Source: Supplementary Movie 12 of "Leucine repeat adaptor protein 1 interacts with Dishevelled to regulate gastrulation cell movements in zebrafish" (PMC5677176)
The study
The authors study how the adaptor protein Lurap1 and the Wnt/PCP scaffold protein Dishevelled (Dvl) relate to cell shape, polarity and movement during convergence and extension in zebrafish embryos. They film single labelled cells under different genetic conditions.

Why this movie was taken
It is the Dvl knockdown condition in a series on single-cell behaviour. Wild-type embryos received a high dose of morpholinos against dvl2 and dvl3a (4 and 10 ng per embryo). Labelled donor cells were transplanted at sphere stage into unlabelled hosts given the same morpholinos, and cells in the notochord were filmed live at about 90% epiboly. Green is membrane GFP (cell outline and any protrusions); red is Histone2B-RFP (nucleus). Single panel; anterior is probably up, as in the matching figure. Movies in this study were taken every 15 or 30 s for 15 or 30 min; which applies here is not stated. No clock or scale bar is visible. The movie was identified from its number and file order; its own legend was not available.

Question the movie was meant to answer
What shape does a notochord cell have when Dvl2 and Dvl3a are reduced, and does it form protrusions, of what kind and in which directions?

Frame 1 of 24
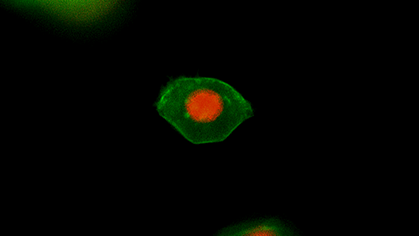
A single notochord precursor sits among host neighbours that are present but unlabelled, so membrane GFP reveals only its own outline and Histone2B-RFP its nucleus. In normal gastrulae, such cells elongate mediolaterally, pull on neighbours through polarised protrusions and wedge between them, which narrows the notochord and lengthens it along the head-tail axis. Dishevelled relays Wnt/PCP signals to the actin and myosin machinery that aligns this behaviour. Here donor and host both have reduced Dvl2 and Dvl3a, so the movie asks what shape and protrusive activity remain when the cell and its surroundings share the defect.

At the start the cell is polygonal and only modestly elongated, roughly 1.4 times as wide as it is long, with the wider axis mediolateral if anterior is up. Its smooth, straight posterior borders are probably contacts held taut against unseen neighbours. Protrusive membrane is not absent: short, filopodia-like spikes fringe the anterior and one lateral side, and the opposite lateral tip is slightly ruffled, but no broad lamellipodium extends. The round, intact nucleus indicates interphase, and membrane GFP spots beside it are probably Golgi or endosomes. One frame cannot show whether the spikes are transient or directionally biased.

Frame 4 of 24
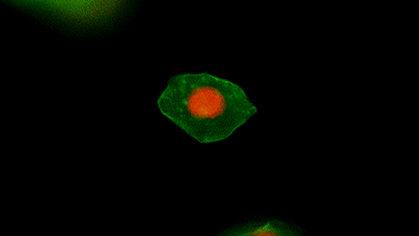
The Dvl-depleted cell keeps remodelling its edge without becoming more elongated: its width-to-length ratio stays near 1.4. The anterior spikes prove short-lived. One near the middle of the anterior edge lengthens, then shrinks to a small peak, while the fringe along one anterolateral flank is largely lost. Such turnover fits filopodia that extend and withdraw without gaining a lasting hold, although a thin spike could also leave the focal plane.

Both lateral ends change as well. The formerly fringed end becomes smooth and rounded, with a faint membrane arc just inside it, and the opposite tip forms a small rounded knob. These could be small blebs, where membrane bulges from a weakened cortex, or blunt protrusions; membrane GFP alone cannot separate them. Actin dynamics and membrane deformation therefore persist despite reduced Dvl, but neither end has yet made a broad, sustained mediolateral protrusion. The flat posterior border also becomes more pointed, probably as contacts with unseen neighbours shift.

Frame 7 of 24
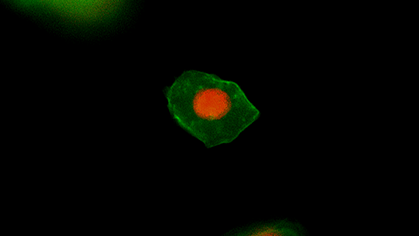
The Dvl-depleted cell tilts its long axis more than it shortens it. Its mediolateral width falls from about 1.4 to 1.2 times its anteroposterior length, yet along its own long axis it is still about 1.35 times longer than wide, because that axis swings from roughly 12° to 24° off mediolateral. The tilt comes from local reshaping: one lateral end pulls in while the anterolateral shoulder above it and the posterior corner push outward. Alignment with the mediolateral axis, which PCP signalling normally sets, therefore slips while elongation itself hardly changes.

The two rounded lateral features did not last. The terminal knob resolves into a pointed corner and the opposite rounded end flattens almost at once, so neither gained mediolateral ground. Such brief bulges fit blebs or unsuccessful blunt protrusions.

Protrusive activity then shifts to the shoulder, where short spikes appear and give way to a broader, smoother, dimmer margin, while a faint fringe forms on the adjacent lateral edge. Actin assembly therefore probably continues, but with an anterolateral rather than strictly mediolateral bias over this interval. The anterior edge dips into a shallow concavity and straightens toward the pointed corner, probably under tension from unseen neighbours. The nucleus shifts with a nearby labelled cell, suggesting tissue movement or stage drift rather than active migration.

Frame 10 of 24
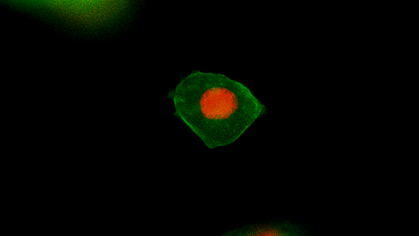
The Dvl-depleted cell now shortens along its own long axis, from about 1.35 to 1.25 times longer than wide, although it protrudes from both lateral ends. The previously sharp lateral tip grows a faint fringe that becomes a short, ruffled flap beyond the brighter membrane edge. This fits a small lamellipodium-like protrusion, although membrane GFP cannot confirm its actin content.

The opposite end first forms small, dim bumps. Its margin then pulls inward, leaving several short spikes on that end and the adjoining anterolateral flank. These could be new filopodia or retraction fibres still attached to neighbours. This withdrawal, larger than the advance at the flap, accounts for most of the shortening, so the cell can still place small protrusions mediolaterally but does not use them to stay elongated.

Most of the nuclear displacement comes late, toward the flap. The labelled posterior neighbour does not follow this step, but the blurred anterior one shifts part of the way, so drift may contribute while the cell also pulls itself or is pushed by unseen neighbours. The concave anterior flank bows outward and the posterior corner becomes blunter.

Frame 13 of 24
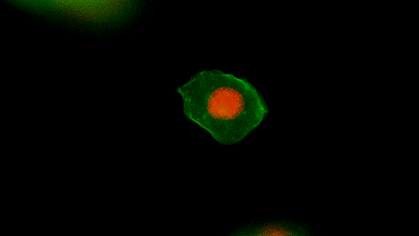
The Dvl-depleted cell remodels both lateral ends with little net change in shape: it stays about 1.2 times wider than long, or 1.3 along its tilted long axis. At one end, the scattered spikes give way to a single tapered beak. Relative to the nucleus its tip barely moves while the edge beside it withdraws and turns concave, so the beak looks drawn out, probably as a retraction fibre or a protrusion still attached to an unseen neighbour. It then shortens to a stub with a bright tip, as membrane gathers there.

At the opposite end, the flap blunts and spreads into a faint fringe along the lateral edge, leaving a small point and a thin, dim margin on the anterolateral flank. Protrusive activity thus relocates without gaining ground. The posterior corner rounds into a lobe after the adjoining border briefly notches, probably from shifting contacts and cortical tension.

The nucleus moves toward the former flap, but the labelled posterior neighbour now shifts by a similar amount. That favours tissue movement or drift over self-propulsion in this interval.

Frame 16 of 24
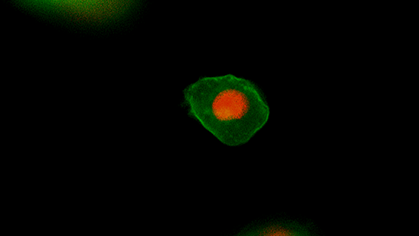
The Dvl-depleted cell keeps renewing small protrusions, but none lasts long enough to lengthen it. The beak loses its bright tip and broadens to a blunt corner as the concave edge beside it fills out. That corner then pulls in, and a fuzzy fringe of short spikes appears along the same lateral edge. The spikes could be new filopodia or retraction fibres; their appearance as the edge withdraws leaves both open.

The anterolateral flank opposite briefly carries a dim flap beyond its bright membrane edge, which shrinks to a thin margin, as expected of a small lamellipodium-like protrusion or bleb. The adjacent lateral point rounds off smoothly. With one end retracting and the other barely advancing, the cell narrows slightly but stays about 1.2 times wider than long, since the anterior edge also pulls in.

The nucleus again moves away from the retracting end. The posterior neighbour moves nearly as far, so tissue movement or drift could account for most of this step. A shallow notch deepens in the posterior side of the nucleus beside overlapping membrane GFP, perhaps an organelle pressing on it.

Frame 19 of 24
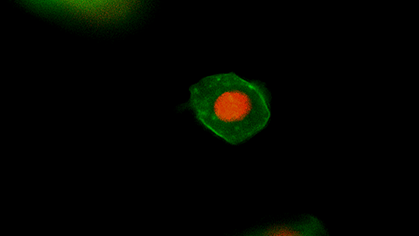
The Dvl-depleted cell now makes its longest protrusion so far, yet its body becomes rounder. From the fringed lateral end, a thin, dim process reaches about a fifth of a cell width beyond the edge, holds briefly, then begins to fade and shorten. It appears mainly by an outward step of its tip, larger than the retreat of the edge beside it, which favours extension over a retraction fibre, unless it entered focus from another plane.

On the opposite anterolateral flank, a dim flap swells after the process appears. The bright membrane edge stays inside it, whereas a bleb should carry membrane GFP to its outer rim. A lamellipodium-like sheet over or under a neighbour is therefore more likely. Between the two, the anterior edge draws up into a single pointed peak and then subsides, probably a brief pull on one contact. The cell thus protrudes on opposed sides, but its body falls to about 1.1 times wider than long, so these protrusions have not elongated it.

Bright membrane GFP spots become clearer inside, mostly toward the process; they may be endosomes or a shift in focus. The nuclear notch smooths out, so it was a passing indentation.

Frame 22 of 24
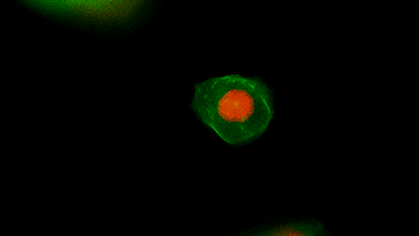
The Dvl-depleted cell loses its longest protrusion while broadening the sheet on the opposite flank, so it still renews protrusions without converting them into elongation. The thin lateral process dims and shortens until only a fuzzy margin remains; it probably withdrew without a lasting hold, though a focus shift could exaggerate its loss. The anterolateral flap instead persists, its membrane GFP approaching the brightness of the cell body, while the old bright edge breaks into an arc inside the new margin. This fits a lamellipodium-like sheet spreading over or under neighbours. Several edges and internal spots change together, however, so part of this may be a different optical level.

The lateral point beside the flap briefly sharpens, then blunts, and the posterior corner rounds, probably as contact tension shifts. The body remains only 1.1 to 1.2 times wider than long. The nucleus moves toward the flap, but the posterior neighbour moves at least as far, favouring tissue movement or drift. The posterior nuclear notch returns, again near membrane GFP, so it is recurrent rather than simply passing.

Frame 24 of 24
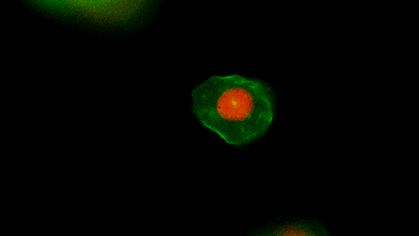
The Dvl-depleted cell ends the movie by filling out its formerly fringed lateral end, with little gain in overall elongation. The spiky margin becomes a smoother edge with one small corner, the adjoining anterior flank bows outward, and the straight posterolateral border lengthens toward that end and turns slightly concave. This fits cytoplasm and cortex advancing behind the withdrawn process, with contact tension shaping the border, although a slightly different optical level could contribute. The opposite sheet persists while the arc inside it blurs, as if it is merging with the body. The nucleus shifts slightly toward the filled end while the posterior neighbour drifts the other way, so drift does not explain this small step.

Across the movie the cell falls from about 1.4 to 1.2 times wider than long, so it fails to sustain even modest elongation. Its protrusions are few, short and brief: most barely clear the cell edge, and only one reached about a fifth of a cell width. Earlier work concluded that lowering Dvl suppresses protrusions while raising it randomises them (PMC7554312). This cell fits weakened rather than abolished protrusive activity, with polarity also failing, though one cell cannot establish either.

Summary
In normal notochord, Wnt/PCP signalling through Dishevelled is known to align cell shape and protrusions mediolaterally, so that cells wedge between neighbours and lengthen the axis. Here one cell with reduced Dvl2 and Dvl3a, among similarly depleted hosts, keeps reshaping its edge weakly and loses its modest elongation. Times are frame numbers, since the interval is unstated.

The cell starts about 1.4 times wider than long, fringed with short spikes (frame 1). By frame 7 the ratio along the body axes is about 1.2, mainly because the long axis tilts; along its own axis the cell is still about 1.35. It then shortens in two steps, to about 1.25 as one lateral end withdraws (frames 9–12) and, after a small rebound to 1.3 (frames 13–17), to about 1.2 (frames 20–24). Spikes, a beak and small flaps turn over at both lateral ends without holding ground. The longest protrusion, a thin lateral process about a fifth of a cell width long, appears at frames 17–19 and is gone by 22; an opposing sheet persists. The nucleus and the labelled posterior neighbour shift by similar net distances, so tissue movement or drift explains most displacement.

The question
The movie answers for one cell. It is polygonal to rounded, and its mediolateral elongation falls from about 1.4 (frame 1) to 1.1–1.2 (frames 19–24). In the study's wild-type movie a notochord cell stays roughly 2 to 3 times longer than wide, with filopodia mainly at its lateral ends. Loss of maternal and zygotic Dvl2 and Dvl3a likewise rounds midline cells (PMC6095615).

The Dvl-depleted cell does protrude, but weakly: filopodia-like spikes (frames 1, 10, 16), a beak that may be a retraction fibre (frame 12), one thin process (frames 17–19) and small flaps or sheets (frames 10, 15, 18–24). They arise laterally, anterolaterally and, early on, anteriorly; few arise posteriorly. In most frames nothing extends clearly beyond the body. By contrast, the companion cells lacking Lurap1 or overexpressing Xdd1 carry many long filopodia in several directions. Reduced Dvl thus looks closer to weakened protrusion than to randomised protrusion, in line with the view that lowering Dvl suppresses protrusions and raising it randomises them (PMC7554312). The dark display may hide the faintest processes, and single cells without an actin marker cannot settle this.

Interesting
1. One posterolateral border stays mostly smooth and forms no large protrusion from frame 1 to 24, brightening after frame 4; it notches briefly (frames 11–12) and carries a thin, dim fringe around frames 17–20. A stable adhesive or contractile contact may suppress protrusion there, independently of full Dvl levels. The persistence is clear; the cause is a guess. Filming cadherin and myosin reporters with labelled neighbours, then laser-cutting the border, would test it.

2. The anterolateral sheet extends beyond a bright membrane edge (frame 19), which later becomes an internal arc (frames 22–24). The cell may be crawling over or under neighbours instead of wedging between them. Confidence is low to moderate, because edges lose sharpness at the same time, as a focus change would cause. Fast z-stacks with an F-actin reporter and differently labelled neighbours would decide.

3. The nucleus is dented repeatedly on its posterior side (most at frames 15–16 and 21–22), by less than a tenth of its radius, near membrane GFP; by frame 24 a bright spot overlies it. Golgi or centrosome-associated membrane might press on it, perhaps reporting organelle position. Confidence is low, since the signals may only overlap optically. Centrosome and Golgi markers, compared between control and Dvl-depleted cells, would test this.

